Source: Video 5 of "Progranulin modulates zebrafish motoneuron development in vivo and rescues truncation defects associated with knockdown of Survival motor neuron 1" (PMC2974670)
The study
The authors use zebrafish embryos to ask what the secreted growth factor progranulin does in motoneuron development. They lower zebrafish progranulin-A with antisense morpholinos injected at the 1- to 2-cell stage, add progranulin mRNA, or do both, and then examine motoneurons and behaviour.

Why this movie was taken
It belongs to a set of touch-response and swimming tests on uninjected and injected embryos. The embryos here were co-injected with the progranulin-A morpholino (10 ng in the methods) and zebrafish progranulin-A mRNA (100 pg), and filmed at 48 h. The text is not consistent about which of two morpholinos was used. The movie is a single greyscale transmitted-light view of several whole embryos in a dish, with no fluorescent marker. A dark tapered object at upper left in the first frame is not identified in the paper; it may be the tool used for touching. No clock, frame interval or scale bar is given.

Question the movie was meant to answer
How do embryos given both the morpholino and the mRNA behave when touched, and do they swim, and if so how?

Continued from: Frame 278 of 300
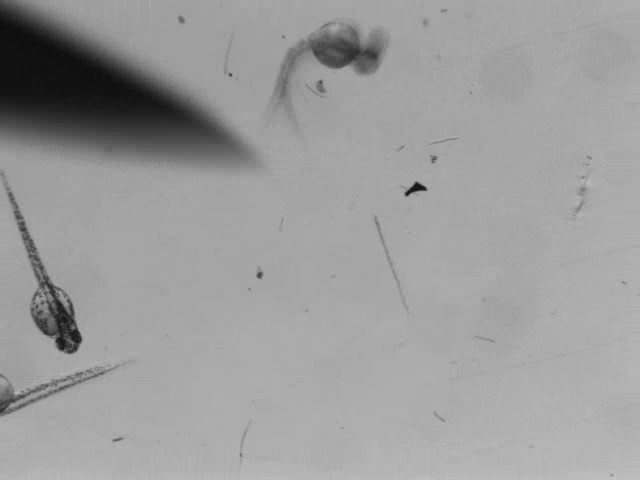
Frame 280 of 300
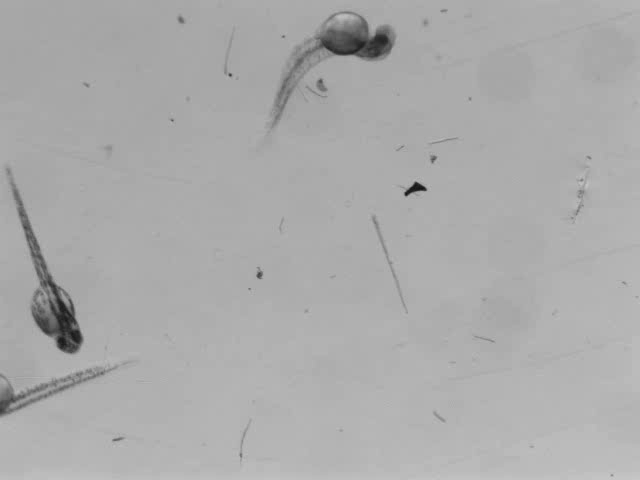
The fourth embryo is still moving under its own power, with its spinal circuit probably driving the tail through a smaller stroke or nearing the end of its burst. It advances by roughly a third of a yolk's width while loose material beside it stays put, so the water is not simply carrying it. The tool has now left the field, which rules out a continuing push, though not a short glide.

The tail's two widely split positions give way to one broad, gentle curve with a soft tip, and the dark eye becomes more distinct. This fits slower or smaller side-to-side beating, but a single exposure could also catch another phase of the same beat, so I cannot yet say the motoneurons have stopped.

The first and second swimmers lose sharpness together but keep straight tails and nearly the same positions. Withdrawal of the tool probably changed the water surface or focus, so neither shows a new response.

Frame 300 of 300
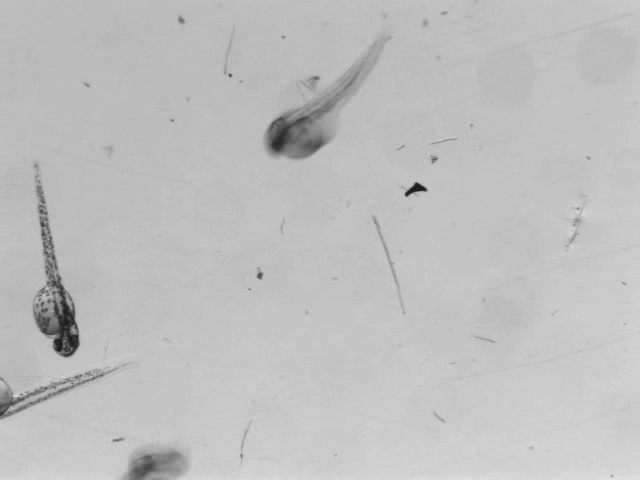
The fourth embryo's burst is not over; its spinal circuit launches another vigorous turn and swim with the tool out of view. It first creeps headfirst by about a yolk's width. Its tail tip then appears folded beside the yolk at the field edge, and within a few frames the head re-emerges on nearly the opposite heading. That fits strong one-sided trunk contraction, resembling an escape bend, though contact with something out of view could have prompted it. It then travels about half a body length, still blurred, probably by alternating tail beats.

Another embryo, probably the third or fifth, slips blurred into the field's edge, too briefly seen to judge its swimming. The first swimmer rolls with a straight tail, probably passively, and the second stays quiet.

The movie ends with all five embryos having turned and swum away after touch, although the first and fourth needed a second touch to do so. Motor output therefore works with both reagents, but rescue still depends on comparison with morpholino-only and uninjected embryos.

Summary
In zebrafish, touch endings in the skin excite hindbrain and spinal neurons, which drive motoneurons and trunk muscle to give a fast bend and then alternating tail beats. These 48 h embryos behaved as if that chain works, though nerve activity was inferred from movement. The first embryo gave one fast bend without travelling at its first touch (about frame 36), but swam about a body length after a second (54–68), then rested (76). The second escaped from about frame 94 and was still by 114. The third turned by 142, turned again by 148 with the tool clear, and swam out of view by 168. The fourth only turned at first touch (202–214). The fifth turned, ran to the field edge and back, and made a long, curving run (228–256). Touched again, the fourth swam (270–278) and made another turn and run (280–300). Untouched embryos stayed quiet, shifting only passively. Each picture is held for two frames, so only about 150 distinct moments were recorded. Without a frame interval, latencies and tail-beat rates remain unknown; beats of 20 to 80 per second are reported in developing zebrafish (PMC8492062).

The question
Embryos given both reagents respond to touch and swim. All five turned and swam after contact, with fast reorientation, blurred or doubled tails and headfirst travel continuing once the tool was clear (frames 54–68, 94–110, 134–164, 228–258, 270–300). Bursts were brief in the first two animals and longer in the fifth and the fourth. Responses were not uniform: the first and fourth gave only a bend or turn at first touch. In the companion 48 h movies, all four wild-type embryos swam out of view after one or more touches, while five knockdown embryos bent or turned, some with repeated tail beats, but ended within about half a body length of their starting places. The travel seen here is closer to wild type, which fits rescue. Numbers are small, though, touch strength varied and animals left the field, so the movie answers clearly in kind but only partly in quantity, and it cannot show motor-axon structure.

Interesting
First, the first and fourth embryos each gave one short bend or turn, then swam on a second touch (36 then 54–68; 202–214 then 270–300). This could mean sensitisation, a stronger stimulus or chance; confidence that the responses differed is high, in the cause low. Repeated calibrated touches or water jets, filmed at high speed, would test it.

Second, the third embryo made a second turn to the same side before travelling (142–168), and the fourth turned again with the tool gone (280–300). Escape may include repeated one-sided drive, or a collision may have triggered the fourth's turn. Confidence is moderate. High-speed tail tracking in a wider field, with paired motor-nerve recordings, would separate these.

Third, embryos nudged by swimmers or their wakes did not swim (60–68, 154–164, 240–256), and even the first swimmer, jolted by its neighbour's turn (94–100), did not start a new run, though tool touches elicited escape. Gentle contact may fall below threshold, or a recent swim may leave the circuit less excitable. Confidence is low, because contact force is unknown. Graded von Frey filaments, comparing injected with uninjected siblings, would measure thresholds.

